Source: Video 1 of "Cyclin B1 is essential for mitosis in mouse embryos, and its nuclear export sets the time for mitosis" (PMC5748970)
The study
The authors cross Cyclin B1 +/− mice to obtain +/+, +/− and −/− embryos, culture them from fertilization onward in a multiwell imaging chip, film them live, and genotype each embryo by PCR at the end. They ask what Cyclin B1, and its location in the cell, does in the early cell cycles.

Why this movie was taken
It is part of the basic description of how embryos of the two genotypes develop in culture. Two embryos from the same litter are shown side by side: wild type (left, labelled +/+) and Cyclin B1-null (right, labelled −/−). Imaging is transmitted light, differential interference contrast; there is no fluorescent marker. Filming starts at the late two-cell stage. The printed clock is in hours:minutes and runs from 00:00 to 39:10; most movies in the paper have a frame every 8 or 10 min. There is no scale bar in the frames shown. Divisions are not synchronous between blastomeres, and their onset can differ by several hours between littermates.

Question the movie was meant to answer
How do the timing and appearance of cell divisions and later development compare between the two embryos?

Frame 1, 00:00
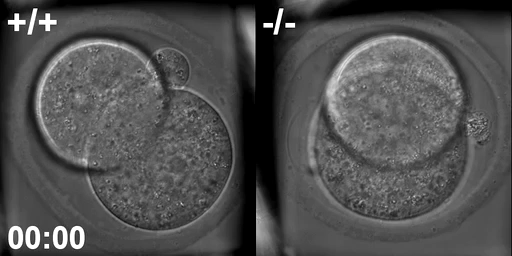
Each embryo consists of two large blastomeres, the daughters of the fertilized egg's first division, enclosed with a polar body in the zona pellucida. Their next division needs Cdk1, which is activated by binding a cyclin. In many cells Cyclin B1 is the main partner, accumulating before mitosis, moving into the nucleus around entry, and being destroyed so that the cell can exit. The null embryo cannot make its own Cyclin B1, but it came from a heterozygous oocyte, so maternal protein or mRNA probably supported its first division. Mouse embryos degrade much maternal mRNA and activate their own genome mainly at the two-cell stage, so the coming divisions test how far any maternal remainder, or other cyclins such as A2 and B2, can carry it.

At this point the two genotypes look equivalent: both pairs of blastomeres are round, smooth-edged and evenly granular, with no cleavage furrow. The null pair overlaps more because of how it lies in the well. The polar body is smooth in the wild type and granular in the null, probably degenerating, which is common and says little about the blastomeres. No nuclear outline is clear in this focal plane, so I cannot tell whether any blastomere has already entered mitosis.

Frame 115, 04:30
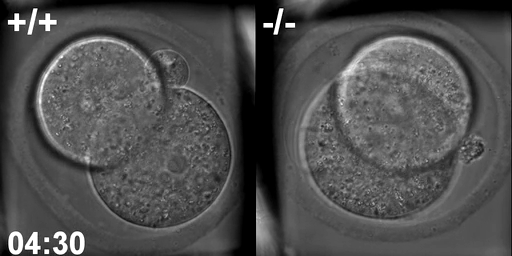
Both embryos are still in their second cell cycle: neither has divided in four and a half hours, and all four blastomeres remain round and unfurrowed. This fits the known two-cell stage in mouse, where a long G2 overlaps with major genome activation and Cdk1 is held inactive, largely by inhibitory phosphorylation, while cyclins accumulate.

The lower wild-type blastomere probably remains in interphase. A smooth, granule-free disc near its centre becomes clear within the first hours and persists. It is small for a whole nucleus, so it may be a nucleolus, which would disassemble at mitosis, though a vacuole or a nucleus cut off-centre is possible. The null blastomeres show only vague central patches, so I cannot stage them.

The null blastomeres shift slightly over one another and the polar body moves along with them, probably through passive turning inside the zona. So far, lacking a zygotic Cyclin B1 gene causes no visible difference, but without a division its role in mitosis is untested here.

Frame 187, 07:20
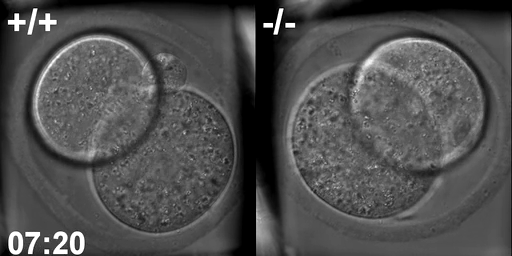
The lower wild-type blastomere is probably entering mitosis. Smaller smooth discs join its central one, making a cluster of three or four by 06:50; a single smaller disc remains at 07:10, and by 07:20 all are gone, leaving an area with few granules. A cluster of smooth discs fits the nucleoli of one nucleus better than a vacuole: as Cdk1 activates, nucleoli disassemble and the nuclear envelope breaks down. The faint central spot in the upper blastomere also fades, but both cells shift slightly in this step, so nuclei drifting out of focus remains possible. A furrow would settle it, and neither cell has one yet.

The null blastomeres also remain undivided. The pale central patch in the upper one is still faintly visible, but it is too vague to show whether that cell is in interphase. The pair slides slowly apart, reducing its overlap, while the polar body slips out of focus and probably lies behind the upper blastomere, where a dark patch appears. That suggests continued turning within the zona. Even if the wild type leads, a difference this small is within normal littermate variation.

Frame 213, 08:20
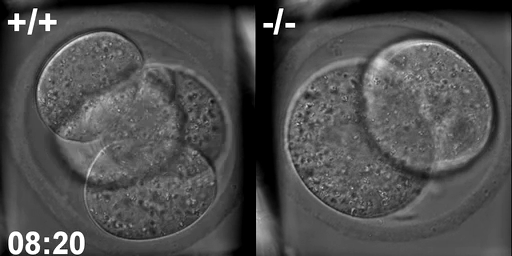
The wild-type embryo completes its second cleavage, going from two cells to four. The lower blastomere is still round at 08:00 and is two cells by 08:10; the upper one, slightly elongated at 08:10, is split by 08:20. Furrowing therefore takes minutes after many hours of preparation. In other cells, APC/C triggers anaphase by destroying securin and cyclin B, and as Cdk1 activity falls, the spindle midzone directs RhoA to build the actomyosin ring that pinches the cell. That machinery is not visible here. The division supports the earlier mitotic reading of the lower cell: about 40 to 60 minutes separate loss of its discs from cleavage, a plausible length for mitosis in early mouse embryos. The new daughters already overlap and have shifted within the zona.

Both null blastomeres remain whole, with no furrow. They could be in prolonged G2, unable to finish mitosis, or simply later; a lag this short cannot distinguish these from normal littermate variation.

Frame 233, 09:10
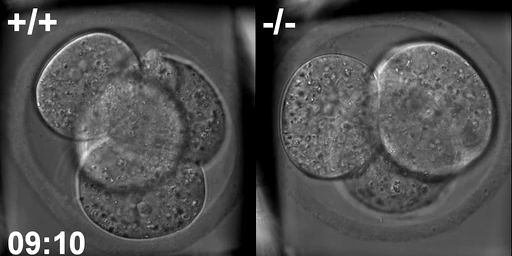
The null embryo makes its first cleavage of the movie, so at least one of its blastomeres can enter and exit mitosis without a zygotic Cyclin B1 gene. The lower, left-hand blastomere is round at 08:40, flattens and elongates by 08:50, as expected in anaphase, and is two separate cells by 09:00. The cut is as quick and clean as in the wild type. Enough Cdk1 activity must have come from elsewhere, probably maternal Cyclin B1, another cyclin such as B2 or A2, or both; this movie cannot separate them. Its sister is still whole, leaving three cells, but such asynchrony is ordinary, as is a lag of under an hour behind the wild type. For the cell that divided, a block in G2 or mitosis is now ruled out.

The wild-type daughters round up and pack together. Small smooth discs become clear in two of them from about 08:40, probably reforming nuclei or their nucleoli as Cdk1 stays low, although vacuoles could look similar.

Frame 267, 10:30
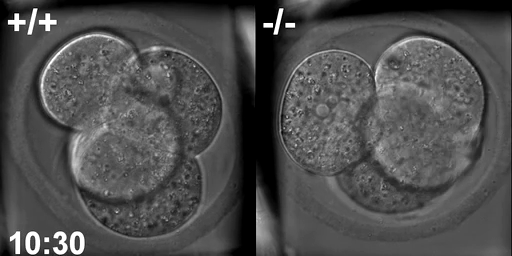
The null embryo probably completes its second cleavage, so both of its blastomeres have now passed through mitosis without a zygotic Cyclin B1 gene. The remaining large blastomere is round through 10:10; by 10:30 its outline is longer and notched on one side, and two overlapping rounded cells seem to take its place. The overlap hides the furrow, so a clean separation of the daughters is not certain. The sisters divided nearly 90 minutes apart, against about 10 in the wild type. That could reflect slower Cdk1 activation on a limited cyclin supply, but ordinary asynchrony explains it as well.

In the null daughter born by 09:00, a smooth disc with a smaller one beside it is clear by 10:30, probably nucleoli in a reformed nucleus.

The wild-type embryo stays at four cells, which slowly resettle. The disc in its lower daughter fades by about 09:40, too soon for another mitosis, so focus drift is likely; disc loss alone is therefore weaker evidence of mitotic entry than my 07:20 note suggested.

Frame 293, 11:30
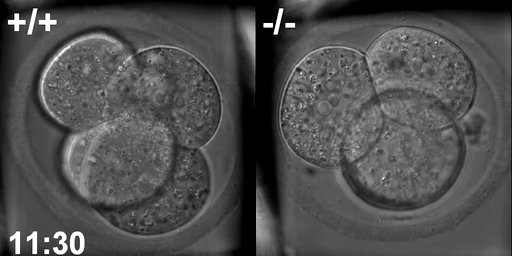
The null embryo has now finished its second cleavage. By 10:40 a continuous membrane separates the upper daughter from the rounded one overlapping it, settling the doubt I left at 10:30. Both blastomeres have therefore exited mitosis and completed cytokinesis without a zygotic Cyclin B1 gene. The lower cell from the earlier division gradually disappears behind the new round daughter, so three outlines are obvious, but the embryo most likely still has four cells.

The new upper daughter appears to be returning to interphase: faint smooth discs emerge in it by about 11:20, probably nucleoli in a reforming nucleus, as expected once Cdk1 activity has fallen. Its older neighbour keeps its disc throughout, and the two cells settle against each other along a straighter contact. This is too early to call compaction, which normally starts at the eight-cell stage. The dark, granular polar body reappears beside them as the cells shift.

The wild-type embryo remains at four cells. Two similar discs become clear in its right-hand blastomere, consistent with interphase, though focus may have revealed them.

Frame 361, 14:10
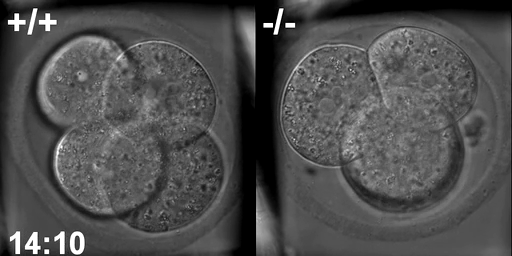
Both embryos are in the interphase of their third cell cycle, and no blastomere divides or furrows in these 160 minutes. In mouse, this cycle usually lasts around ten hours or more, covering DNA replication and a G2 in which cyclins accumulate for the next mitosis. About six hours after the wild-type divisions and three and a half to five after the null ones, a pause is expected in both genotypes.

The null cells look as healthy as the wild type. The left-hand blastomere keeps its smooth disc with a fainter companion, and the disc in the upper one becomes clearer by about 13:10, consistent with nucleoli in intact nuclei, although focus contributes. The wild-type right-hand cell also shows a disc for most of the interval, fading by 14:10, probably through focus drift.

The wild-type cells slowly slide apart, the two lower ones overlapping less, while the null cells barely move. All stay rounded, so neither embryo is compacting. Any need for zygotic Cyclin B1 should show at the next mitosis, as maternal supplies probably dwindle.

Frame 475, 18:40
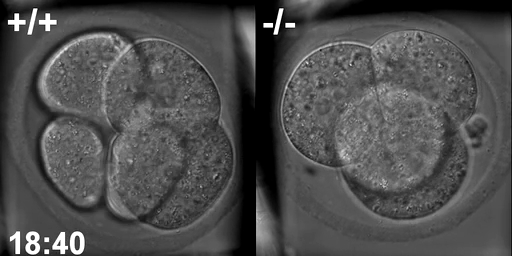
The wild-type embryo begins its third round of cleavage, going from four cells to five. Its lower left blastomere is still whole at 18:30, but by 18:40 two elongated daughters face each other across a narrow gap. That cell was born around 08:10 to 08:20, so its cycle took roughly ten hours. A pale spot near its centre, probably a nucleolus, is clear at 17:40, weaker at 17:50 and gone from 18:00, about 40 minutes before the daughters appear. The same order and spacing in the two-cell blastomere make mitotic entry likelier than focus drift. The upper left neighbour also loses its disc by 18:10 and flattens by 18:40, so it too is probably in mitosis.

The null embryo remains at four cells. Its round blastomere slides upward and uncovers the fourth cell beneath, confirming the earlier count. A faint disc persists in the left-hand cell, suggesting interphase. These cells are only eight to ten hours past their own births, so they are not yet overdue, and zygotic Cyclin B1 remains untested in this cycle.

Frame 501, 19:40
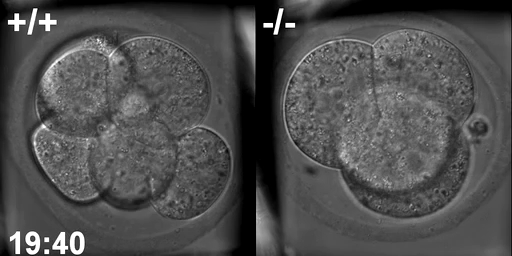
The wild-type embryo continues its third round of cleavage. The upper left blastomere divides along the viewing axis: whole at 18:40, it is replaced at 18:50 by overlapping outlines, and by 19:20 a smaller rounded cell lies over its sister's edge. That comes about 40 minutes after its disc vanished. The lower right blastomere is large and undivided at 19:30; by 19:40 a smaller, rounded daughter sits at the right, while its sister most likely lies partly under the central cell. Its cycle lasted a little over eleven hours, against about ten for the first cell to divide, so the wild type itself shows about an hour's spread. The embryo now probably has seven cells. The daughters born by 18:40 close their gap and press together, probably as cortical tension relaxes and adhesion is restored. The upper right cell stays whole and still shows discs at 19:40, suggesting interphase.

The null embryo remains at four cells, with no furrow. Its older pair is about 10 h 40 min old, within the wild-type range, so this is not yet evidence of delay.

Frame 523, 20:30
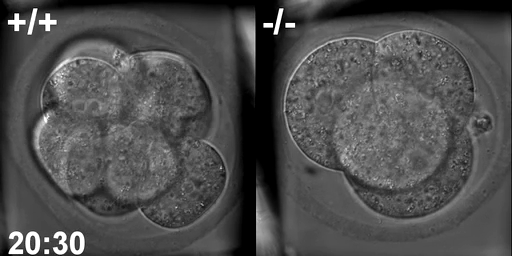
The wild-type embryo is probably finishing its third round of cleavage. The upper right blastomere, the last clearly whole cell of the four, loses its discs by 19:50 and stays smooth and round through 20:20; by 20:30 it flattens along the top and is notched on its lower side, as expected of cytokinesis within a single 10-minute step. This again puts cleavage about 40 minutes after disc loss. Overlap hides a complete boundary between daughters. Its cycle lasted about 12 hours, widening the wild-type spread to 10 to 12. Two smooth discs emerge in the upper left cell by 20:20 to 20:30, probably nucleoli in a nucleus that reformed after the division around 18:50, so the embryo is probably at eight cells.

The null embryo remains at four cells. Discs sharpen in its left-hand blastomere and persist within the outline of the overlying round one, suggesting interphase rather than mitotic arrest, though focus contributes. Its older pair is about 11.5 hours old, still within the wild-type range, so no delay is established.

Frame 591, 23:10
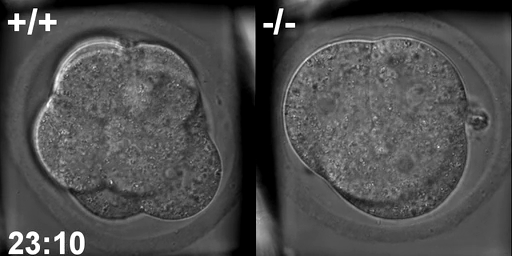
Both embryos are now compacting, although the null still has four cells. In the wild type, contacts widen from about 21:20, boundaries between blastomeres blur by 22:20, and the notches between them become shallower by 23:10. The null blastomeres do the same over these hours: the overlying round cell spreads onto its neighbours, and the outer contour becomes almost continuous. In other mouse embryos, E-cadherin adhesion and actomyosin contractility at the free surface drive this flattening. Compaction here therefore does not require the eight-cell stage or zygotic Cyclin B1, consistent with earlier work showing that its clock can run independently of cell number.

The null embryo's third cleavage now looks late: its older pair is about 14 hours old, beyond the 10 to 12 hours of the wild-type cells, and its younger pair nearly 13. Smooth discs, probably nucleoli, remain visible in three of its cells. That favours a long interphase, probably G2 with too little Cdk1 activity to enter mitosis, over mitotic arrest. Slow cycling is not excluded.

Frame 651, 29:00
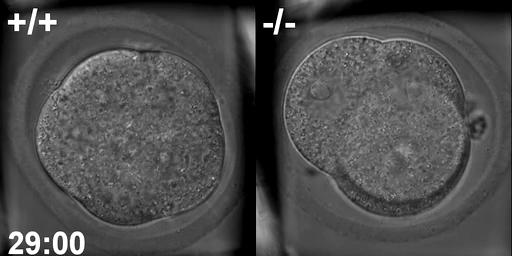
The wild-type embryo has compacted into a nearly smooth mass, while the null remains at four cells and is partly losing its flattened form. The record jumps from 23:50 to 27:30, so most wild-type flattening falls in the gap. Its individual boundaries are no longer visible, so divisions cannot be counted, but small discs, probably nucleoli, suggest that some cells are in interphase.

The null blastomeres are now roughly 18 to 20 hours old, against wild-type third cycles of 10 to 12, so the delay is clear in this pair. The upper two keep discs, the left one within a paler, granule-poor zone, as expected of a nucleolus inside an intact nucleus. This strengthens the case for long interphase, probably G2, in those cells.

The overlying null cell rounds up from 28:10 to 29:00, pulling back from its neighbours and uncovering the cell beneath. Mitotic cells round in this way, but two blurred discs remain inside its outline at 29:00, which argues against nuclear breakdown; one may belong to the cell beneath. Weaker adhesion or higher cortical tension in interphase is therefore at least as likely. It has no furrow.

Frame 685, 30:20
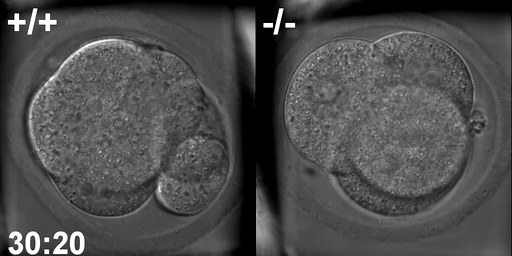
The wild-type embryo is probably starting its fourth round of cleavage. Its compacted mass stays smooth through 29:50; by 30:10 a new contour bulges on the right, and by 30:20 a small rounded body stands out there with a line across it. It may be two overlapping daughters, or one cell rounding for mitosis over a neighbour's edge. Either fits cells born between about 18:40 and 20:30, now some 10 to 12 hours old. Mitotic cells raise cortical tension and can round out of a compacted embryo, so this local loosening need not mean that compaction has failed.

The null embryo still has four cells. The overlying cell stays round with no furrow, roughly two hours after it began rounding, and two blurred discs can still be followed within its outline. Wild-type cells lost their discs about 40 minutes before cleaving, so weaker adhesion fits better than slow mitosis; the notch between the upper two cells deepens too. The upper right cell keeps its disc, supporting interphase there, while the left cell's disc turns smaller and grainier, from nucleolar change or focus drift. Wild-type cells may now be a full cycle ahead.

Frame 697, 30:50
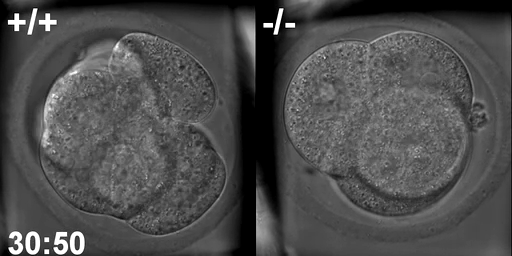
The wild-type embryo loosens rapidly as its fourth round of cleavage probably gets under way in several cells. Within half an hour its nearly smooth mass becomes lobed: the lower right cell broadens against its neighbours by 30:40, the upper right one bulges out, and a deep notch parts them by 30:50, while a rounded outline emerges lower in the mass and out-of-focus bulges come and go at the edge. Cells rounding for mitosis, then furrowing and respreading, would produce such quick remodelling. Overlap hides any complete furrow, so I cannot count divisions, and rotation may contribute. The line across the small body at 30:20 is gone by 30:30, leaving one oval outline, so that line was not secure evidence of two daughters.

The null embryo hardly changes and still has four cells. Its upper right cell keeps its disc, supporting interphase. The overlying cell has now been rounded without a furrow for over two hours, longer than the 40 to 60 minutes estimated for a wild-type mitosis. Two discs stay within its outline, faint at 30:30 and clearer by 30:50, so it is more likely a less adherent interphase cell than one delayed in mitosis, though overlap leaves the owner of each disc uncertain.

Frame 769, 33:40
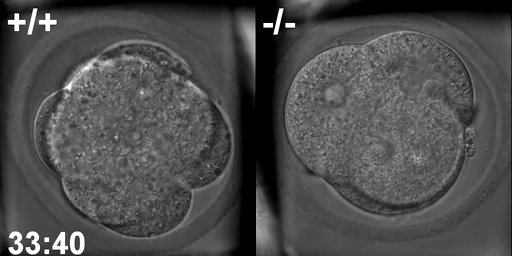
The null embryo flattens again without dividing: its overlying cell, rounded since about 29:00, spreads back over its neighbours until its upper boundary is hard to trace by 33:40. Two discs, probably nucleoli, stay traceable within its outline throughout, and the darker one sharpens by 32:40 to 33:10. The simplest reading is that this cell never left interphase and rounded through a temporary loss of adhesion or rise in cortical tension. An early, reversible step toward mitosis that stopped before nuclear breakdown would look similar; full mitosis without cytokinesis is now unlikely, as is a lasting mitotic arrest. The upper two cells also keep discs. At 23 to 25 hours old, the null blastomeres have spent about twice a wild-type third cycle without cleaving, most consistent with failure to build enough Cdk1 activity for entry.

The wild-type embryo recompacts, supporting division-related loosening at 30:50. A small cell protruding at 31:20 is flattened against the mass by 31:40, and inner boundaries fade, although several rounded lobes persist at the edge. Overlap still prevents a cell count.

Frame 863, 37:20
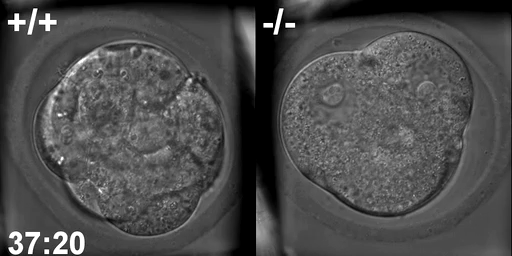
The wild-type embryo consolidates into a more epithelium-like ball. Its peripheral lobes flatten, especially on the right by 35:30, and a thin three-way cell junction is traceable at the left edge from 35:30 to 36:10. Small, round vesicle- or droplet-like bodies also become clear in outer cells. By 37:20 curved boundaries appear inside the mass. They could be interfaces of inner cells or narrow fluid-filled gaps. In other embryos, outer cells seal their tight junctions and pump in sodium, and water follows to form the blastocoel; small fluid pockets may come first. No open cavity is visible, and a focus shift or rotation could reveal the same interfaces, so the start of cavitation is only a guess.

The null embryo stays at four cells, now about 27 to 28 hours old, and remains compacted, its right-hand notch becoming shallower. The upper two cells keep discs, the left one within a clear zone, and a blurred disc stays within the overlying cell's outline throughout, without rounding or a furrow. All this supports continued interphase.

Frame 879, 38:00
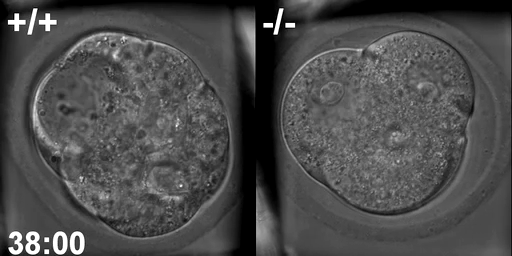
The wild-type embryo is probably beginning to cavitate. A smooth, granule-poor area appears beneath its left-hand outer cells by 37:40 and widens through 38:00, displacing granules toward its rim, and a smaller clear pocket with a sharp rim becomes distinct lower in the mass. In other embryos, outer cells pump sodium inward, water follows, and tight junctions retain the fluid, so pockets grow and merge into a blastocoel. This strengthens my 37:20 guess, although one curved boundary seen then closes into an oval by 37:30 and looks more like an inner cell's outline than a fluid gap. A large vacuole, the granule-free zone of a mitotic cell, or rotation could also produce the clear area; continued expansion would favour a cavity.

The null embryo remains at four compacted cells, now about 28 hours old. The disc in its overlying cell comes into sharper focus, and discs in the upper two cells still favour interphase.

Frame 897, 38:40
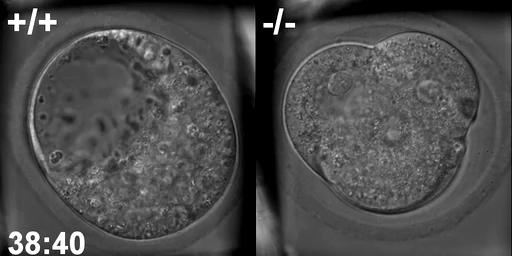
The wild-type embryo is now forming a blastocoel, since the clear area continues to expand, the test I set at 38:00. By 38:40 it occupies much of the left half, with a thin, stretched outer layer on that side and most granular cell mass pushed to the other. Dark granules across it probably lie out of focus in the wall. As in other embryos, the outer cells probably pump in sodium, water follows, and tight junctions hold the pressure. That pressure would explain why the right-hand notch smooths out and the embryo becomes rounder and slightly larger. The lower pocket is lost by 38:30; it may have merged, drained, or moved out of focus. A single vacuole or mitotic cell is now unlikely.

The null embryo remains at four compacted cells, now 28 to nearly 30 hours old, without a cavity. Its upper two discs stay clear and the overlying cell's is faint, still favouring interphase. Compaction therefore proceeded without a third cleavage, but cavitation has not followed so far.

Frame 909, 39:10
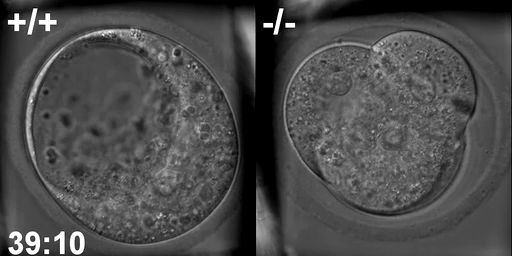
The wild-type embryo goes on inflating its blastocoel. From 38:40 to 39:10 the cavity spreads downward and to the right, its upper rim becomes a smoother arc, and the granular cell mass is pushed into a thicker crescent on the opposite side. The embryo swells slightly as its outer layer stretches thin over the fluid, as expected if sodium-driven water entry outpaces leakage through sealed junctions. The thin layer is probably early mural trophectoderm. Inner cells probably lie within the crescent, but cannot be distinguished here.

The null embryo ends with four compacted cells, about 28.5 to 30 hours old, and no cavity. The overlying cell's disc sharpens while the upper right one fades, probably a focus shift, and the left one persists, so long interphase remains the best reading. Maternal cyclin running out, leaving too little Cdk1 activity to leave G2, would explain one successful cleavage followed by none, but neither DNA content nor Cdk1 is measured. The wild-type cavity is under two hours old, so the null's could merely be late.

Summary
Early blastomeres divide when cyclin-bound Cdk1 becomes active and return to interphase when cyclin is destroyed; adhesion and cortical tension then compact the embryo, and fluid transport by outer cells inflates it. None of these molecules is imaged here.

The wild-type embryo goes from two to four cells by 08:20 and probably reaches eight by 20:30. It compacts from about 21:20, loosens around 30:50 in a probable fourth round, recompacts, and opens a blastocoel from about 37:40. The null embryo also cleaves, at 09:00 and about 10:30, so its second cell cycle runs without a zygotic Cyclin B1 gene, probably on maternal Cyclin B1, other cyclins, or both. It never visibly divides again. Its four cells compact by 23:10 but form no cavity by 39:10. In four wild-type cells, smooth discs, probably nucleoli, vanish about 40 to 60 minutes before cleavage; in the three null cells that can be followed, discs persist or return without any division. That favours long interphase, most likely G2 with too little Cdk1 activity. In the paper's chromatin-labelled Video 2, another null embryo also stays at four nuclei.

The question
The movie answers the visible comparison clearly for this pair. Both embryos complete their second cleavage, the null about 50 minutes to just over two hours behind, within littermate variation (10:30). The wild type then continues dividing while the null stays at four cells (20:30, 30:50), ending as a blastocyst beside a compacted four-cell embryo (39:10). The null cells last 28.5 to 30 hours without cleaving, against 10 to 12 for wild-type third cycles.

It only partly explains the difference: G2 arrest is inferred from discs, maternal supply is untested, overlap prevents exact wild-type counts, 23:50 to 27:30 is missing, and there is one embryo per genotype.

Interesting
1. The null embryo compacts at nearly the same time as the wild type, despite having four cells. Compaction may follow a developmental clock rather than cell number: in myosin mutants, morphogenesis keeps time and even single-celled embryos begin to accumulate fluid (PMC8096435). The absent cavity is therefore not explained by low cell number alone. I am fairly confident of the timing, less of the cause. Test: image E-cadherin and phosphorylated myosin in several null embryos and in wild-type embryos held in G2, and film nulls longer for fluid.

2. The overlying null cell rounds at about 28:10 to 29:00, then respreads by 33:40 without a furrow, while two discs stay within its outline. It probably kept its nucleus and briefly lost adhesion, or began and abandoned an early step toward mitosis; in Video 2 one null nucleus condenses its chromatin for two to three hours, then relaxes. Confidence is moderate that it did not complete mitosis, low on the cause, because one disc may belong to the cell beneath. Test: film labelled chromatin and lamin with a Cdk1 sensor.

3. The left null cell's disc grows gradually, nearly doubling in diameter between 10:30 and 39:00, and becomes textured. It stays sharp-edged in several frames along the way, so focus alone is unlikely to explain this. Lying inside a paler zone of nuclear size, it is more likely an enlarging or fusing nucleolus than a whole nucleus; extra DNA replication during arrest is a guess. Confidence is moderate for growth, low for cause. Test: stain nucleoli and lamin, measure DNA content and EdU incorporation.

